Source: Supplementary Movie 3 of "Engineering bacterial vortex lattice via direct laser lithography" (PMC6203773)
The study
The authors put a concentrated suspension of swimming Bacillus subtilis (strain 1085, cells 5–8 µm long without flagella) among 3D-printed microscopic vertical pillars, and test how such sparse obstacles affect collective swimming.

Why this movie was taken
It is the raw recording of the large-array experiment. Unlabelled bacteria at the bottom surface of a hanging droplet, exposed to air, are seen in transmitted light (×10 objective); there is no fluorescent marker. Pillars 14 µm wide pierce the droplet, and the liquid meniscus distorts the image around each. Five square arrays of 9 × 9 pillars, some cut off by the frame, have spacings of 50–90 µm in 10-µm steps; judging by the frames: 90 (top left), 80 (top right), 70 (bottom left), 60 (bottom middle) and 50 µm (bottom right). Areas between arrays are pillar-free. Playback is at real speed with reduced resolution; no clock or scale bar is visible. The dark marks above some arrays are not explained.

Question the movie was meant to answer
How do the bacteria move between the pillars, and does this differ with pillar spacing or from the pillar-free areas?

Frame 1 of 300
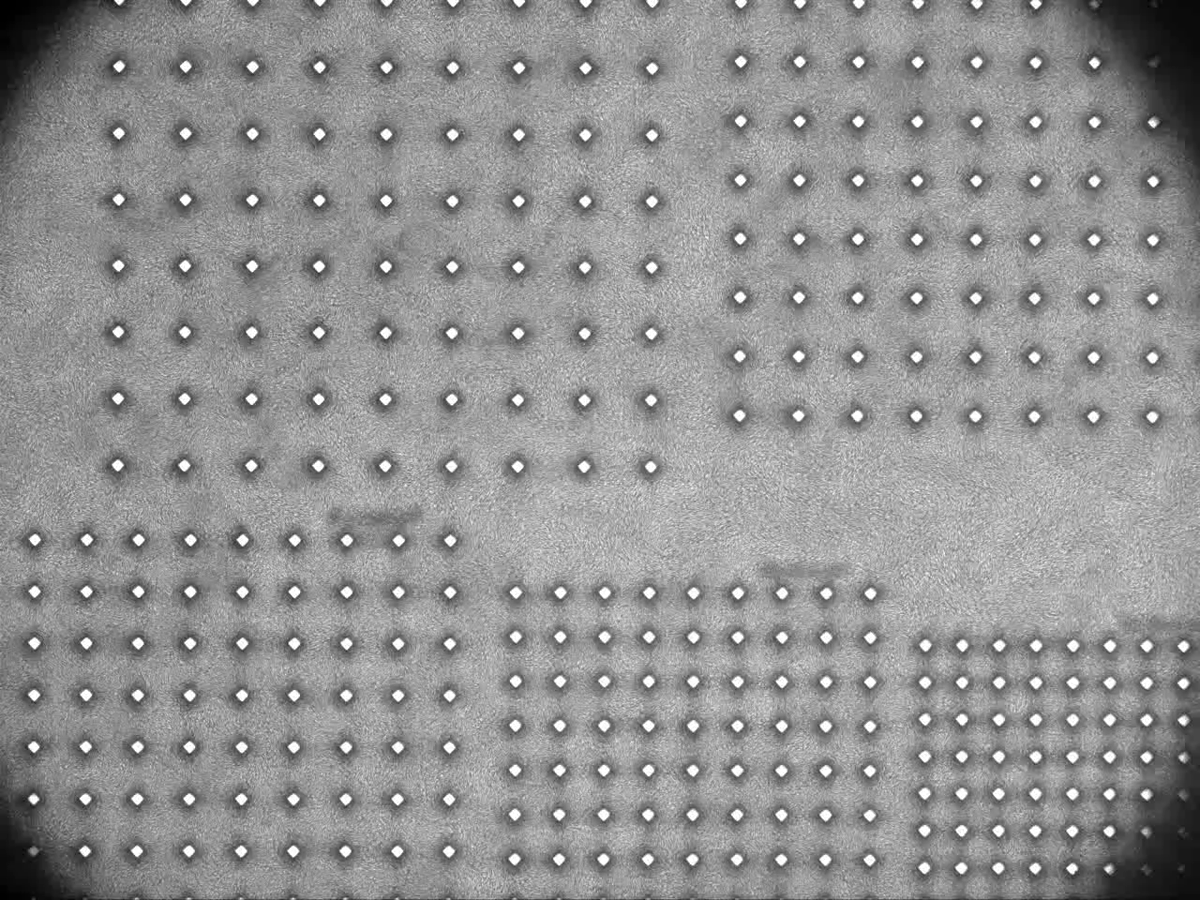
The system is a crowd of Bacillus subtilis dense enough to move as an active fluid. Each rod rotates a bundle of flagella powered by the proton-motive force, and pushes liquid out fore and aft while drawing it in from the sides. In other dense suspensions, collisions and these flows align neighbours into jets and short-lived whirls tens of micrometres across, many cell lengths, which continually form and break up: bacterial turbulence. Respiration sustains this swimming, and the air-exposed droplet surface probably keeps the cells here supplied with oxygen.

The experiment asks whether thin pillars, which leave most of the space open, can organise that flow. In closed wells less than about 90 µm across, walls can hold a suspension in one steady vortex (PMC11929451); here cells can pass freely between neighbouring spaces, and the 50–90 µm spacings bracket the natural whirl size.

At the start, bacteria fill every array and the pillar-free areas as a nearly continuous fine grain, with only faint darker wisps, tens of micrometres across, among the 90 and 80 µm pillars. In the close-up, the grain forms short streaks sharing a direction over small patches, suggesting local alignment of the rods. The dark halos around pillars are meniscus distortion, not necessarily accumulated cells. One still cannot reveal swimming direction, circulation or any effect of spacing; the displacement of the grain from frame to frame can.

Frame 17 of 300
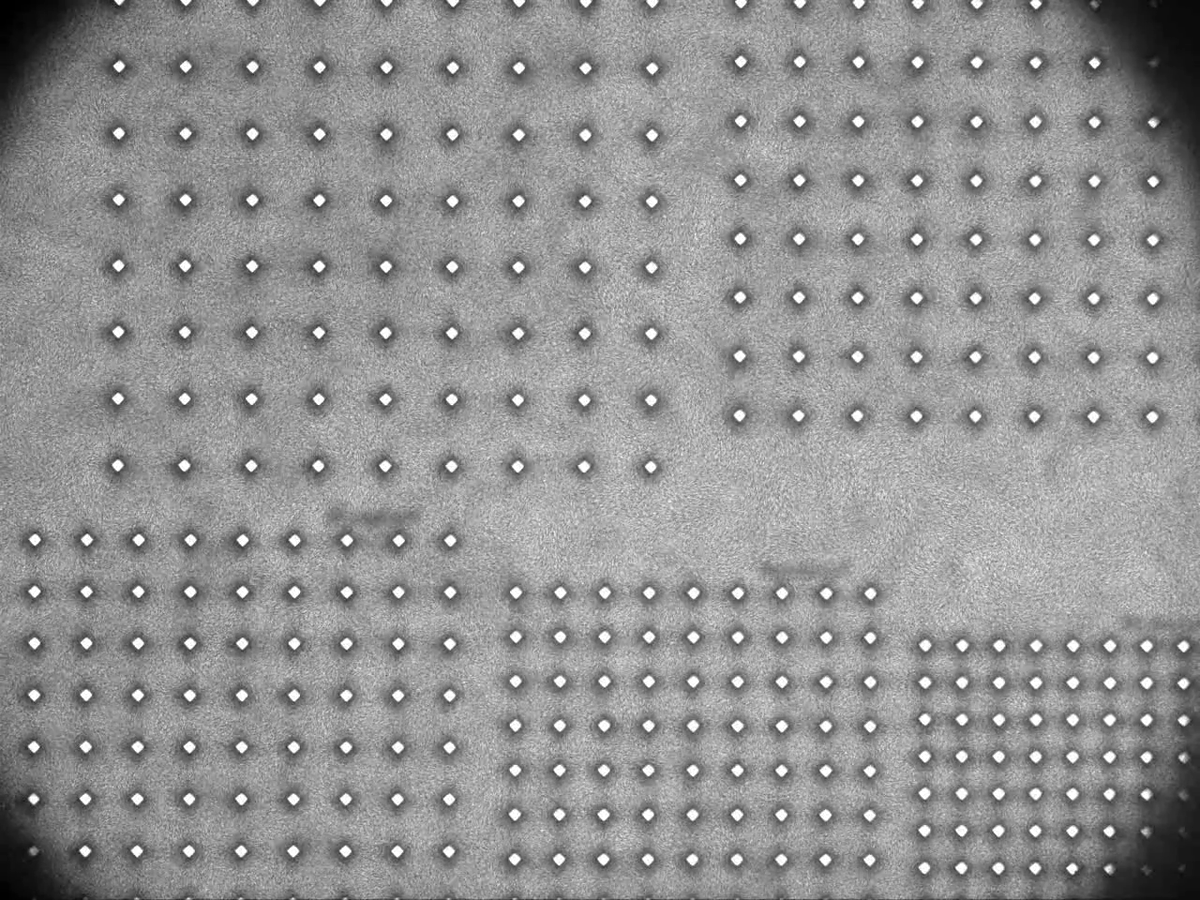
The bacteria are already turning in an ordered pattern: most spaces between four pillars hold a single whirl, and its neighbours mostly turn the other way. The grain shifts by about 1 µm per frame among the pillars. Followed over these 16 frames, about 90% of neighbouring spaces counter-rotate in the 70 and 60 µm arrays, 82% at 80 µm and 64% at 90 µm, where chance would give half. Opposite senses let cells on both sides of a gap between pillars stream along it together, so each whirl probably drives its neighbours like meshed gears. The 50 µm array is hardest to read and is only slightly above chance here.

In the pillar-free strip the grain moves about twice as fast as among the 90 µm pillars, in larger whirls and jets at no fixed place. Pillars probably act as brakes, since liquid must come to rest at their surfaces.

The wisps among the 90 and 80 µm pillars pale only partly, and the darkest persist. They are probably groups of rods that differ in density, tilt or shared orientation. New faint streaks in the open strip show the same kind of remodelling where flow is faster.

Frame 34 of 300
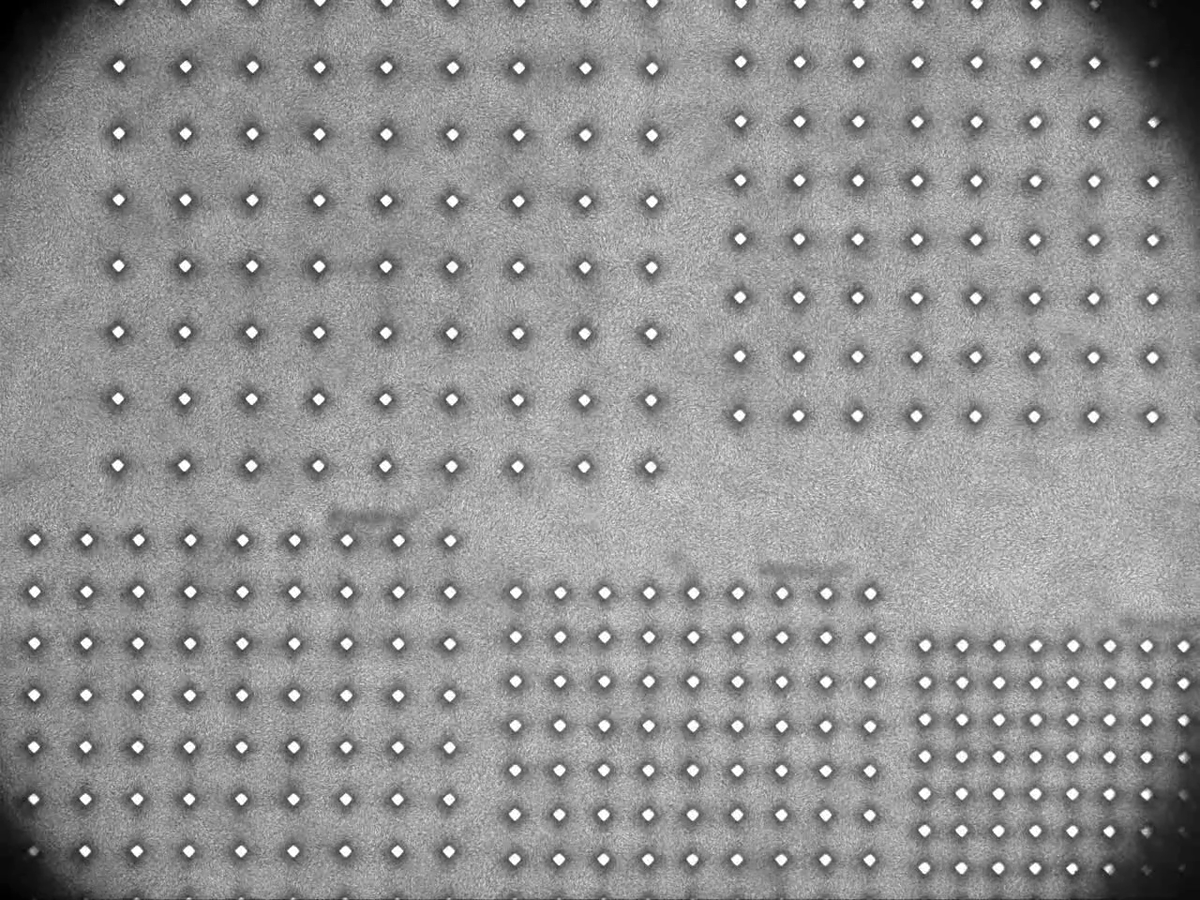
The suspension carries its visible groups along with its flow. In the pillar-free strip below the 80 µm array, a darker group of rods about 50 µm long drifts roughly 25–30 µm along the array's edge in ten frames, in the direction and at about the speed of the grain around it, then loosens. By the end, another faint patch beside the top row of the 60 µm array starts to drift the same way as its surroundings. These groups are therefore probably rods within the moving surface layer; a clump at another depth need not have followed it.

The loss of form fits pusher swimmers. In theory and in other dense suspensions, the flows that rods generate bend and break any aligned group, so a jet cannot stay straight for long.

Between the pillars the motion is more regular. In the 70 and 60 µm arrays about 96% of neighbouring spaces counter-rotate, and only two of 48 spaces at 70 µm change sense from the previous interval. At 80 µm the figure is 88%, at 90 µm 71%, with about a quarter of the 90 µm spaces changing sense. Pillars thus fix where whirls sit and which way they turn, best where spacing is tighter than 80 µm.

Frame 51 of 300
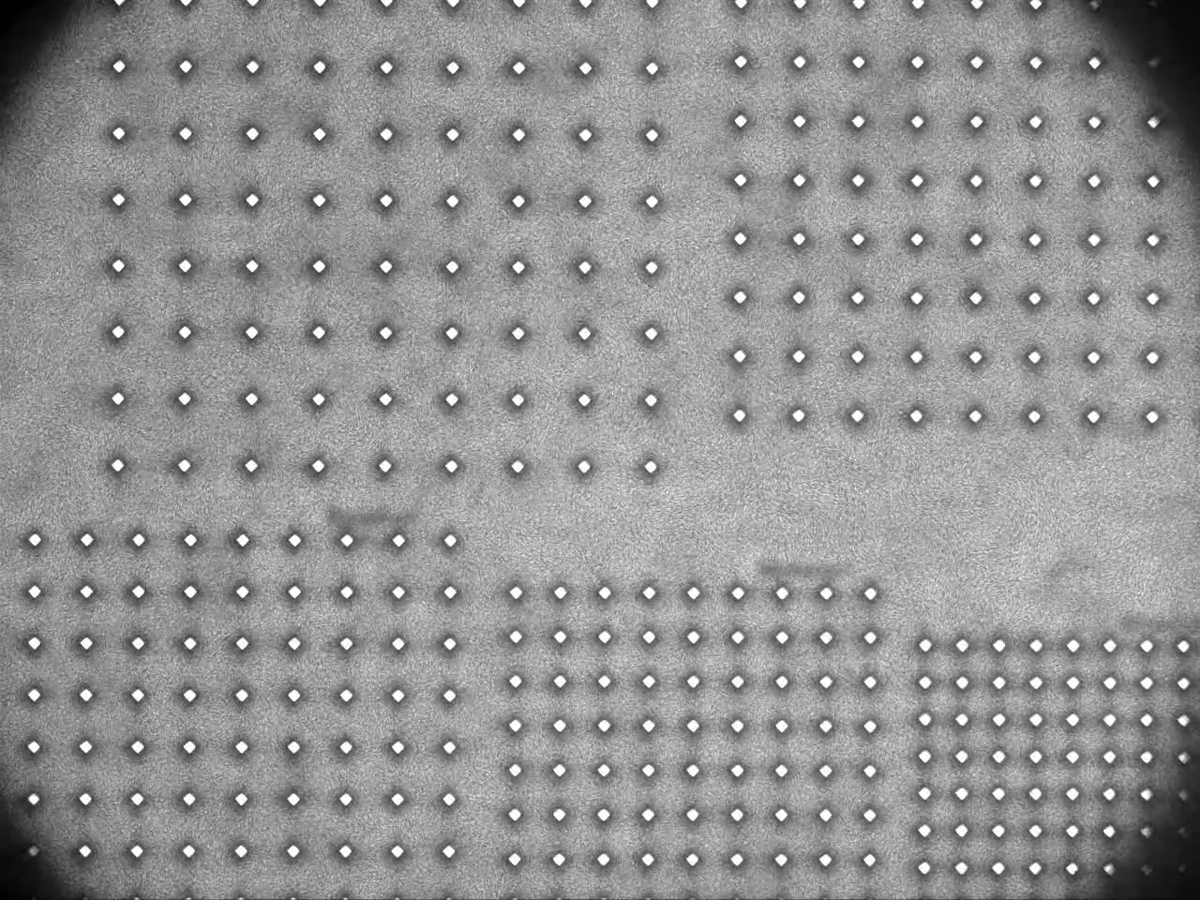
In the open fluid, a whirl spins up and bends a band of bacteria around its rim. Beside the forming band the grain turns clockwise ever faster, at roughly twice the rate of a dozen frames earlier, and a faint arc about 60 µm across sharpens at the whirl's edge over the last frames while the patch beside the 60 µm array fades. The arc is probably a group of aligned rods. In models of pusher suspensions, bending is the distortion that grows fastest in an aligned group; here the flow of the whirl itself is enough to curve it.

The arc lies about 60–120 µm from the top row of the 50 µm array, more than a spacing away, so such a whirl probably does not need an obstacle to seed it.

Within the arrays the whirls stay put. Almost all 70 µm spaces keep the sense they had, and about 95% of neighbours counter-rotate at 70 and 60 µm, 85% at 80 and 70% at 90. The one space breaking the pattern at 70 µm lies in the outer row facing the pillar-free strip, where outside flow can push in.

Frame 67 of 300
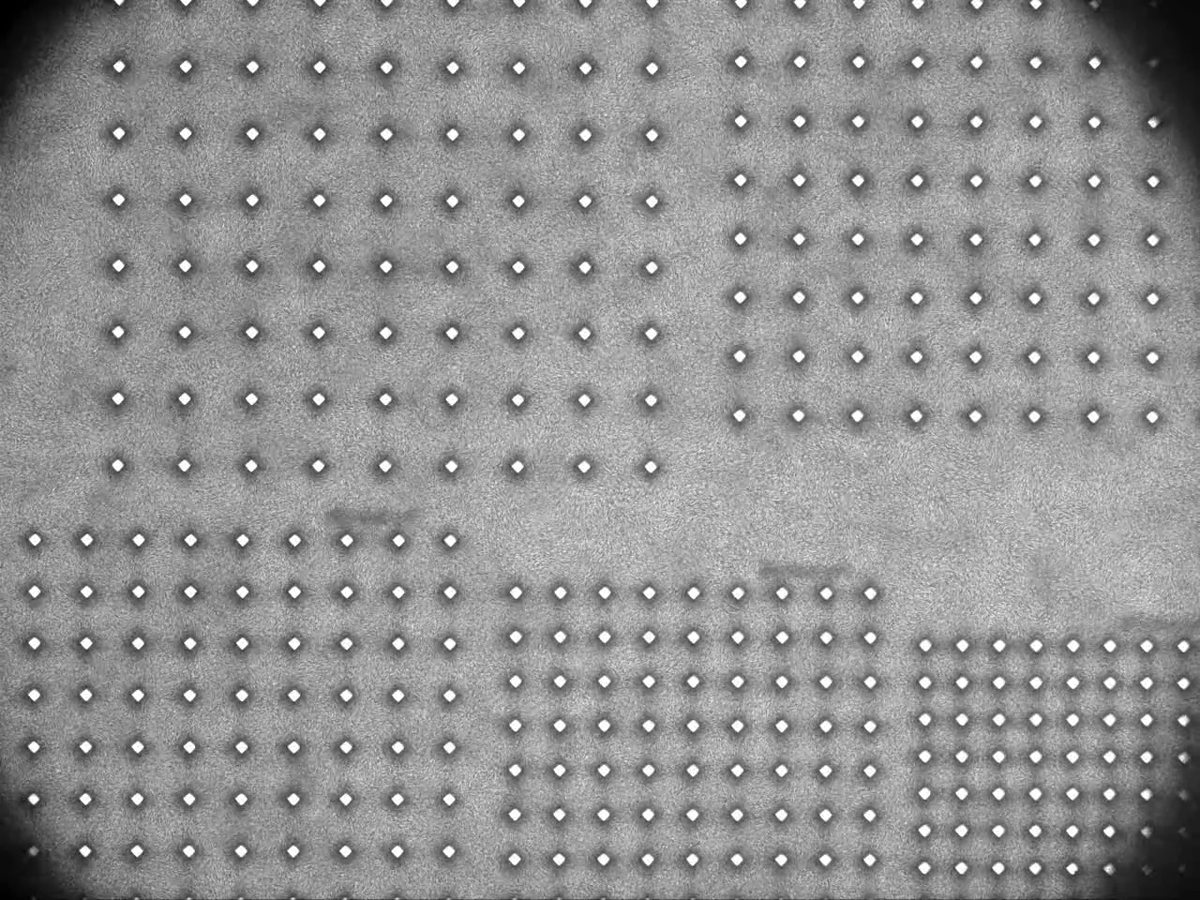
The open fluid replaces one whirl by another, and the band between them is reshaped. The clockwise whirl that bordered the arc dies out by the end of the interval, after perhaps a quarter turn or so, while an anticlockwise one grows on the arc's other side. The arc tightens into an arch between the two, loses one limb and shifts sideways by about 20 µm toward the dying whirl, the way the surrounding grain moves. By the end only a nearly straight streak remains. Flow is therefore enough to explain the streak's displacement, though rods may also tilt or sink.

Neighbouring whirls turn oppositely here too, as the cells they share along their border require, but without pillars the pair has no fixed place and soon gives way.

Among the 70 and 60 µm pillars, by contrast, 95% of neighbouring spaces keep counter-rotating and only one space in each array has changed sense. At 80 µm it is 82%, at 90 µm 73%. A faint darker patch in one gap between neighbouring 80 µm pillars lasts through most of the period; one patch says little, but the steady rotation around it does show an effect of spacing.

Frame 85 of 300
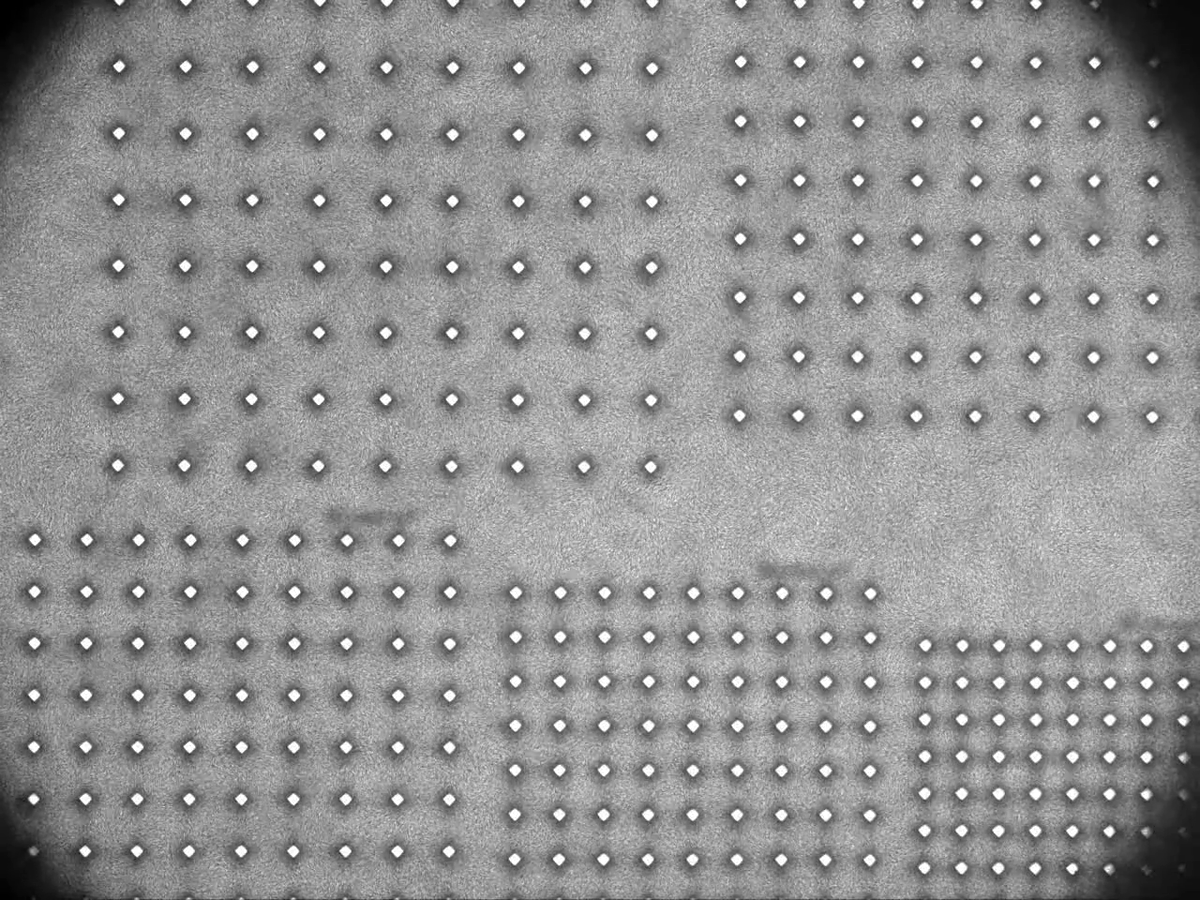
The bacteria finish dissolving the last trace of the curved band: the nearly straight streak in the open fluid above the 50 µm array slides on a little and fades into the grain. Its rods have probably been sheared into other flows, though tilting or loss of focus remains possible. From faint arc to disappearance took about 40 frames, one to two seconds at ordinary video rates. The open flow forgets its rotation on the same scale: at a fixed place the local turning is mostly uncorrelated after about 30 frames.

Among the 80 µm pillars, a faint dark smudge lies between two neighbours in one column by the end. Elsewhere the grain stays even, with no visible build-up around pillars.

Round pillars of this width would fill only about 2–6% of the area at these spacings, so most encounters are between cells. The ordering is therefore probably exerted through the shared flow, by slowing it at each pillar, rather than by capturing cells. It is still present: 96% of neighbouring 70 µm spaces and 94% of 60 µm spaces counter-rotate, against 85% at 80 and 72% at 90 µm, and two 70 µm spaces or fewer change sense while about a quarter of the 90 µm ones do.

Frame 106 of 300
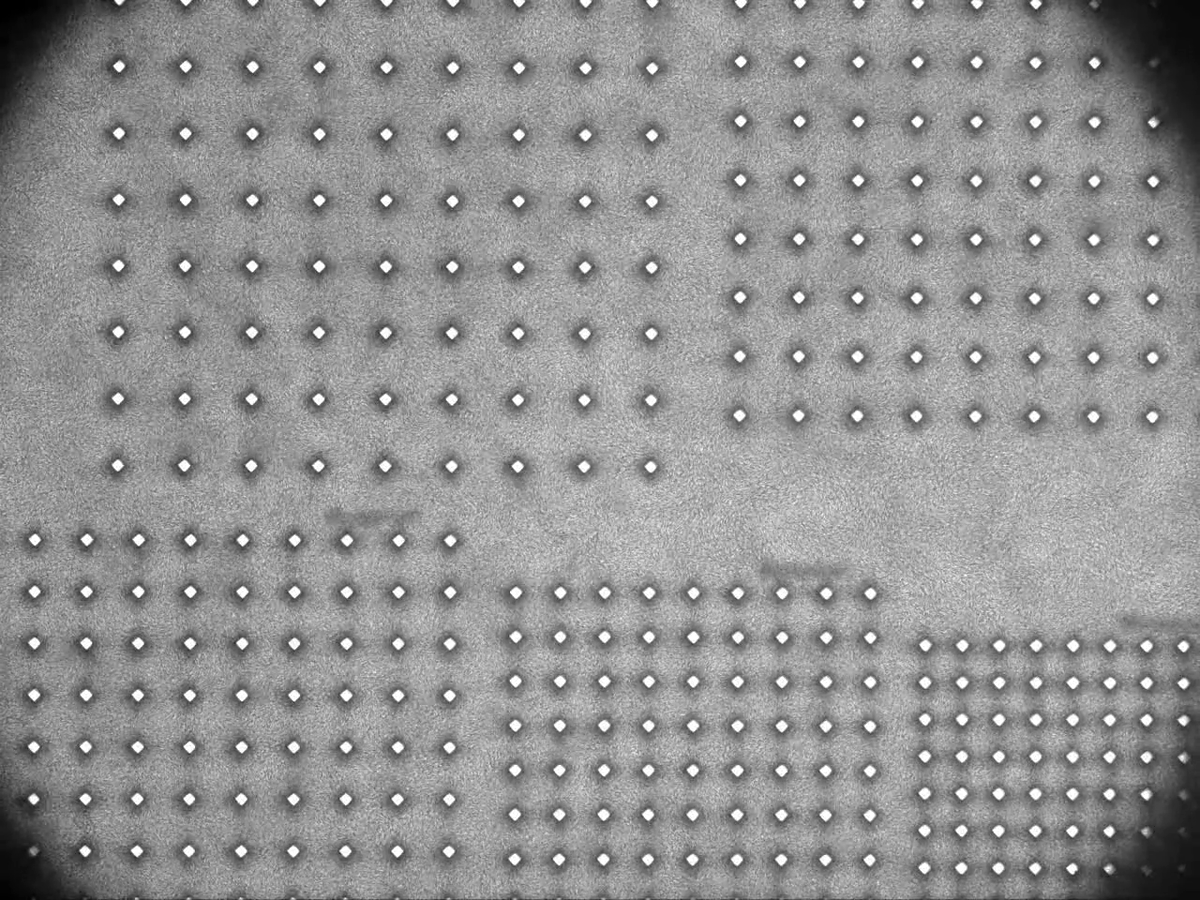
The bacteria keep shuffling between short-lived arrangements in the open fluid while the whirls among the closer pillars persist. The faint smudge between two neighbouring 80 µm pillars is gone by the end, so the pillars did not hold that group. A weak patch just below the 90 µm array also fades within the first few frames. In the pillar-free fluid the light and dark areas are no stronger than before, so nothing suggests that cells gather there.

Inside the arrays the grain stays even although it is circulating. A crowd this dense flows almost like an incompressible liquid, so a vortex mainly turns and carries the rods rather than concentrating them. Order therefore shows in motion and hardly in density.

That order slips a little in the wider arrays: 71% of neighbouring spaces counter-rotate at 80 µm and 65% at 90 µm, with about a quarter of the 90 µm spaces changing sense. At 70 and 60 µm it is still 93% and 90%. Wider spaces probably leave room for the flow to reorganise and to pass through as jets.

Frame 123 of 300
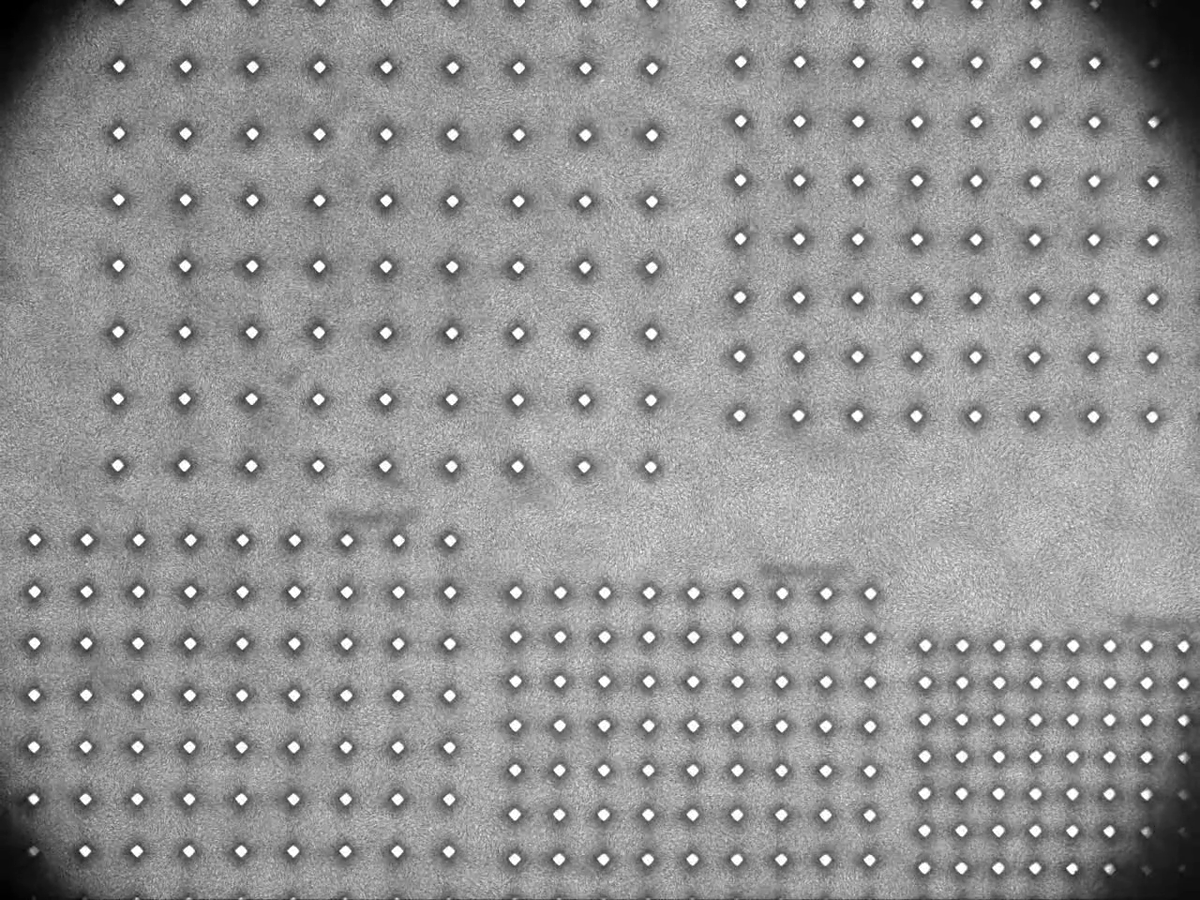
The bacteria gather a visible group in the core of a whirl inside the 90 µm array. A dark smudge about 30 µm across becomes distinct in the last third of the interval, near the middle of a space between four pillars, and stays there. The grain around it turns in one sense throughout, and the four neighbouring spaces turn the other way almost all the time. Rods near a whirl's centre are turned in place rather than carried off, which explains why the group can stay. A shared tilt of those rods may be what makes it dark.

A weaker patch ends up just below the array's bottom row, and a faint dark patch forms just below the 80 µm array. Patches on both sides of the array edges mean that a patch alone is no evidence for ordering by pillars; the rotation is.

That evidence is strongest in the tighter arrays. At 70 and 60 µm, more than 90% of neighbouring spaces counter-rotate, and the few exceptions at 70 µm lie in the outermost row and column. At 80 µm it is 76% and at 90 µm 62%, so this steady whirl belongs to a looser pattern.

